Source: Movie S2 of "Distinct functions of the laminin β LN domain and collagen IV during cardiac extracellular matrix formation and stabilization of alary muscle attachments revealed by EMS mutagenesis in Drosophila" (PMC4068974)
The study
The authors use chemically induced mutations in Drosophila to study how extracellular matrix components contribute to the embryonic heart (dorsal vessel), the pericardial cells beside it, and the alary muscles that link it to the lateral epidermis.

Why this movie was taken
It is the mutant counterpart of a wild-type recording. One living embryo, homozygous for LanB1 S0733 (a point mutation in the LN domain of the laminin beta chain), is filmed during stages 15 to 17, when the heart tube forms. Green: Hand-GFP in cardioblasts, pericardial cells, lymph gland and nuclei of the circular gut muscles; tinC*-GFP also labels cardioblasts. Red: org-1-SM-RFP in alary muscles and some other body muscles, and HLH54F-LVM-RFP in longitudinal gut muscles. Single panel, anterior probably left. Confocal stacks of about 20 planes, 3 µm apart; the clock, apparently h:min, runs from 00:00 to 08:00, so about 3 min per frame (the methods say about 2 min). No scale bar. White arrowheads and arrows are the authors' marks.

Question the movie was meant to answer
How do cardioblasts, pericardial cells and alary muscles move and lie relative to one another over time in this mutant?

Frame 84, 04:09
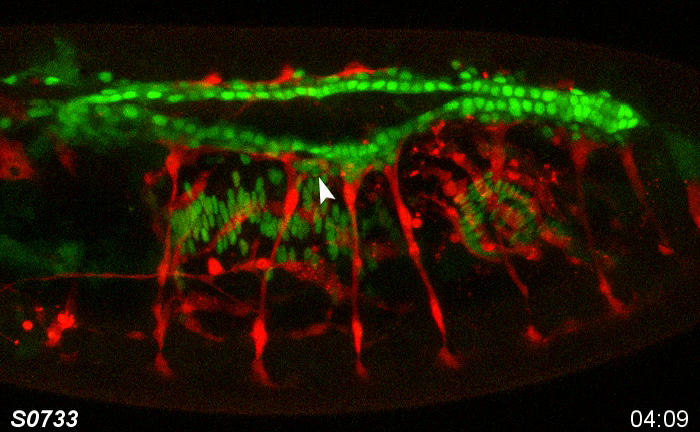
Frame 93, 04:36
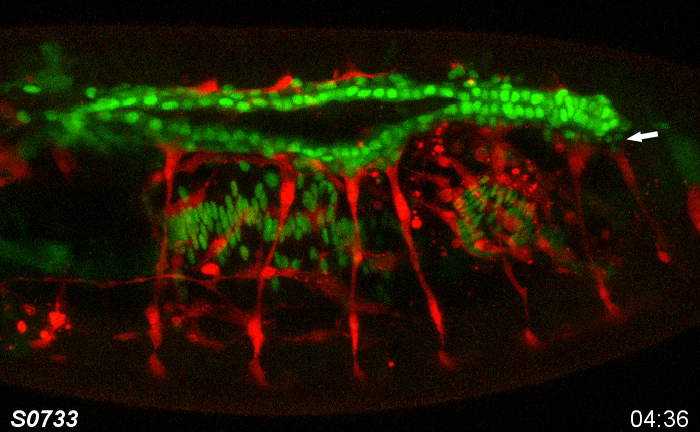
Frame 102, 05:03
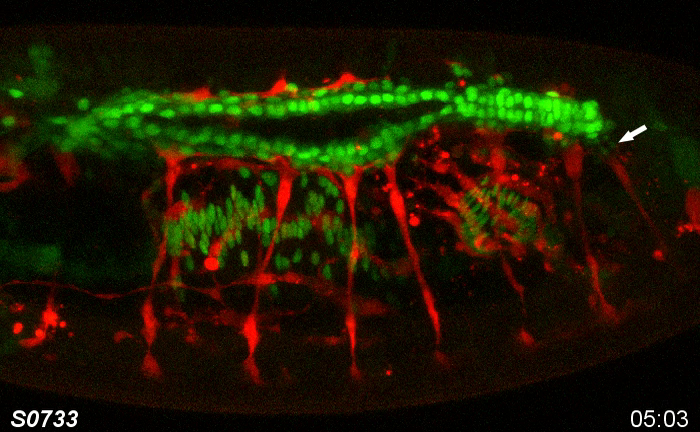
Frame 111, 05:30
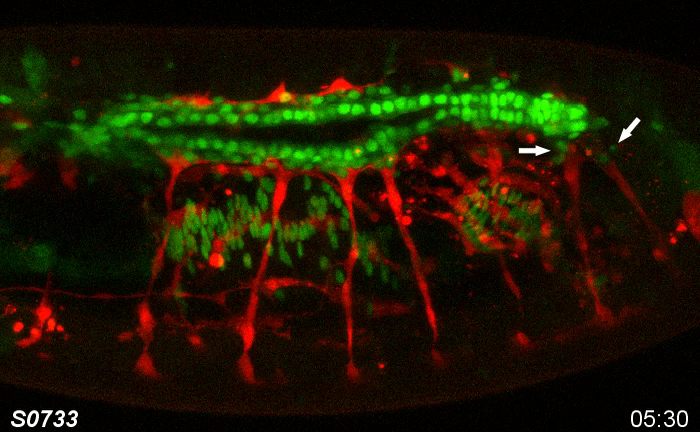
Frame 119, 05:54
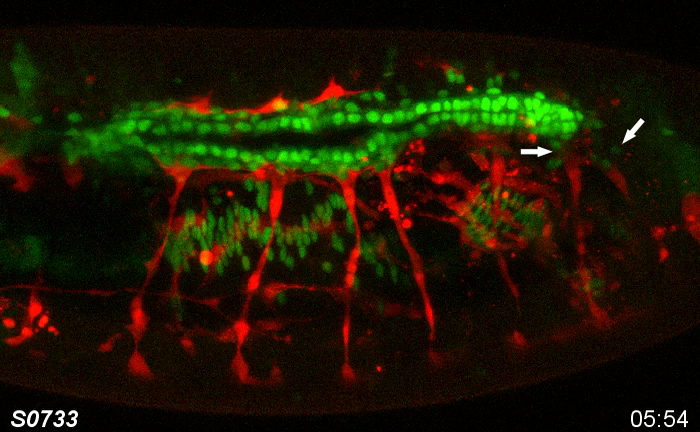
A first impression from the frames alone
The heart seems to shorten from both ends toward mid-body while the alary muscle feet spread apart. The notes follow only the posterior tip. By eye, the anterior end of the bright Hand-GFP tube also retreats toward mid-body, so its visible length falls by roughly a third. The most anterior near-side muscle leans: its dorsal end shifts slightly posteriorly while its epidermal foot moves anteriorly. Across the four clear near-side muscles the feet become more widely spaced, and the dorsal ends as a group do not. Inference: the heart may contract along its axis, or relax elastically, against epidermis moving the other way, so posterior withdrawal need not be only a local loss of anchorage. Head involution is known to move anterior epidermis at these stages and could carry the feet. The anterior end is blurred and may instead leave the imaged depth.

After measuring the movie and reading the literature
Mutant fly heart shortens, mostly at its ends
In one laminin-mutant fly embryo the forming heart shortens by about a quarter, more near its ends than in its middle; the shortening is already in the paper, and the muscle feet spread apart in a normal embryo too.

First, what could not be tested: depth. Only projections exist, so the anterior half of the claim cannot be separated from tilt. Force and anchorage were not measured, and the two-ended pattern was seen in one embryo only.

The first reader thought the mutant heart shortens from both ends while the alary muscle feet spread. The pixels show this. Patches tracked along the heart from frame 84 to 161 converge to 0.75 of their spacing (CI 0.72-0.78; 36 of 37 pass a forward-backward test). Linked nuclei give 0.84 for the last 37 frames but 0.99 for frames 84-124, so early shortening rests on the end patches.

The shortening is uneven: posterior 0.63, anterior 0.41, middle 0.96. The middle is not rigid, however: its halves give 0.82 and 1.06, an unchecked grid about 0.86, and the near-side muscle ends come about 10% closer by eye. The tip starts at about frame 84, the anterior end after about 104. Nuclei visibly crowd anteriorly, but that end blurs.

The foot spreading is separate. Foot span grows from 235 to 286 px before the heart shortens and from 286 to 323 px during it, and wild-type feet also spread. Epidermal movement is the likely source, untested.

In wild type, noisy tracked windows gave 1.01 and 1.02, and dorsal muscle ends move slightly apart, 412 to 438 px. In the double mutant without alary muscles the heart compacts to 0.81 over frames 80-125 (26 of 26 patches), then reads 1.05 over 125-160; its tip retreats but its anterior end does not. So posterior retreat does not seem to need alary pulling, and two-ended shortening did not repeat. The second S0733 embryo shows tip retreat by eye; its anterior end is out of view.

The paper already says that in these mutants posterior anchorage is lost and 'the entire tube shortens significantly', that in this recording 'the dorsal vessel shortens' (Fig. 5H), and that cardiomyocytes are 'arranged more densely' (Fig. 6B). It gives no lengths in what I read. It links anchorage loss to the onset of muscle contraction; this movie shows smooth shortening without twitching, which does not exclude tonic contraction.

My reading is recoil or contraction after anchorage loss, about 60% likely, inferred. What is left as new is a measured, uneven, staged pattern in one projected embryo. Searches found no closer report; nerve cord shortening is a distant parallel. I score it low.

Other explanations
1. Anterior end tilting or leaving the imaged depth (50% as main cause of the anterior part). For: it blurs; a tilt of about 65 degrees would give 0.41; rows also meet there; the anterior end does not retreat in the double mutant. Against: tracks move posteriorly and nuclei crowd. The test needs z-stacks and could not be run.
2. Roll or yaw foreshortening everything (5-10%). For: the heart moves about 65 px in y. Against: foot span rises in the same frames; regions differ.
3. Epidermal movement (head involution) driving the heart change (10%). For: feet move anteriorly. Against: feet spread long before, and in wild type without heart shortening; direction at the anterior heart end is opposite. No epidermal marker, so the origin of foot movement is untested.
4. Alary muscles pulling (10%). For: the paper shows them pulling pericardial cells. Against: the alary-less double mutant shortens (one embryo).
5. Normal closure (5%). For: shortening accompanies tube closure. Against: wild-type dorsal muscle ends go from 412 to 438 px apart, frames 48-90.
6. Contraction of the whole tube along its axis, the first reader's idea (25%). For: both ends come in, and the middle may also shorten (0.82-0.86 in some estimates). Against: strongly uneven, and the ends start at different times.

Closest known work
Nearest: PMC4068974 (source, opened in passages): same embryo; reports shortening of the entire tube, posterior retraction, denser cardiomyocytes. Left as new: numbers, uneven regional shortening and the order of the two ends, in one embryo. PMC10822924 (opened, passages): alary muscle review; cites the source and says the AM-A1 pair is the only one not detaching in laminin B1 mutants; no heart shortening in the passages returned. PMC10390342 (opened, passages): nerve cord shortens asymmetrically tail to head under collagen IV assembly stress; different organ, and loss of laminin impairs it. PMC3305622 (opened, passages): integrin and laminin in cardioblast alignment and lumen; no shortening found. PMC7259718 (opened, passages): CAP in the heart tube; its fractional shortening is beat diameter, not length. PMC5936059 (not opened, abstract opening only): cardiac matrix connects heart to alary muscles.

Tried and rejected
Bright-tube extent alone: threshold-dependent; replaced by tracking. Long nucleus links failed in wild type and the double mutant (0-4 links). Long-window patch tracks failed the forward-backward test in wild type (1 of 37) and mostly in the double mutant (8 of 34) and were not used. Shorter, shift-corrected windows: double mutant good (26/26, 24/24); wild type noisy (20/28, 17/28, minimum median correlation 0.2-0.26, shifts at the search limit), so the wild-type negative leans also on alary attachment spacing. Rejected: foot spreading as a counterpart of heart shortening; a rigid, tethered middle, because several measures conflict. Not possible: z-depth, epidermal marker, spacing in original stacks.

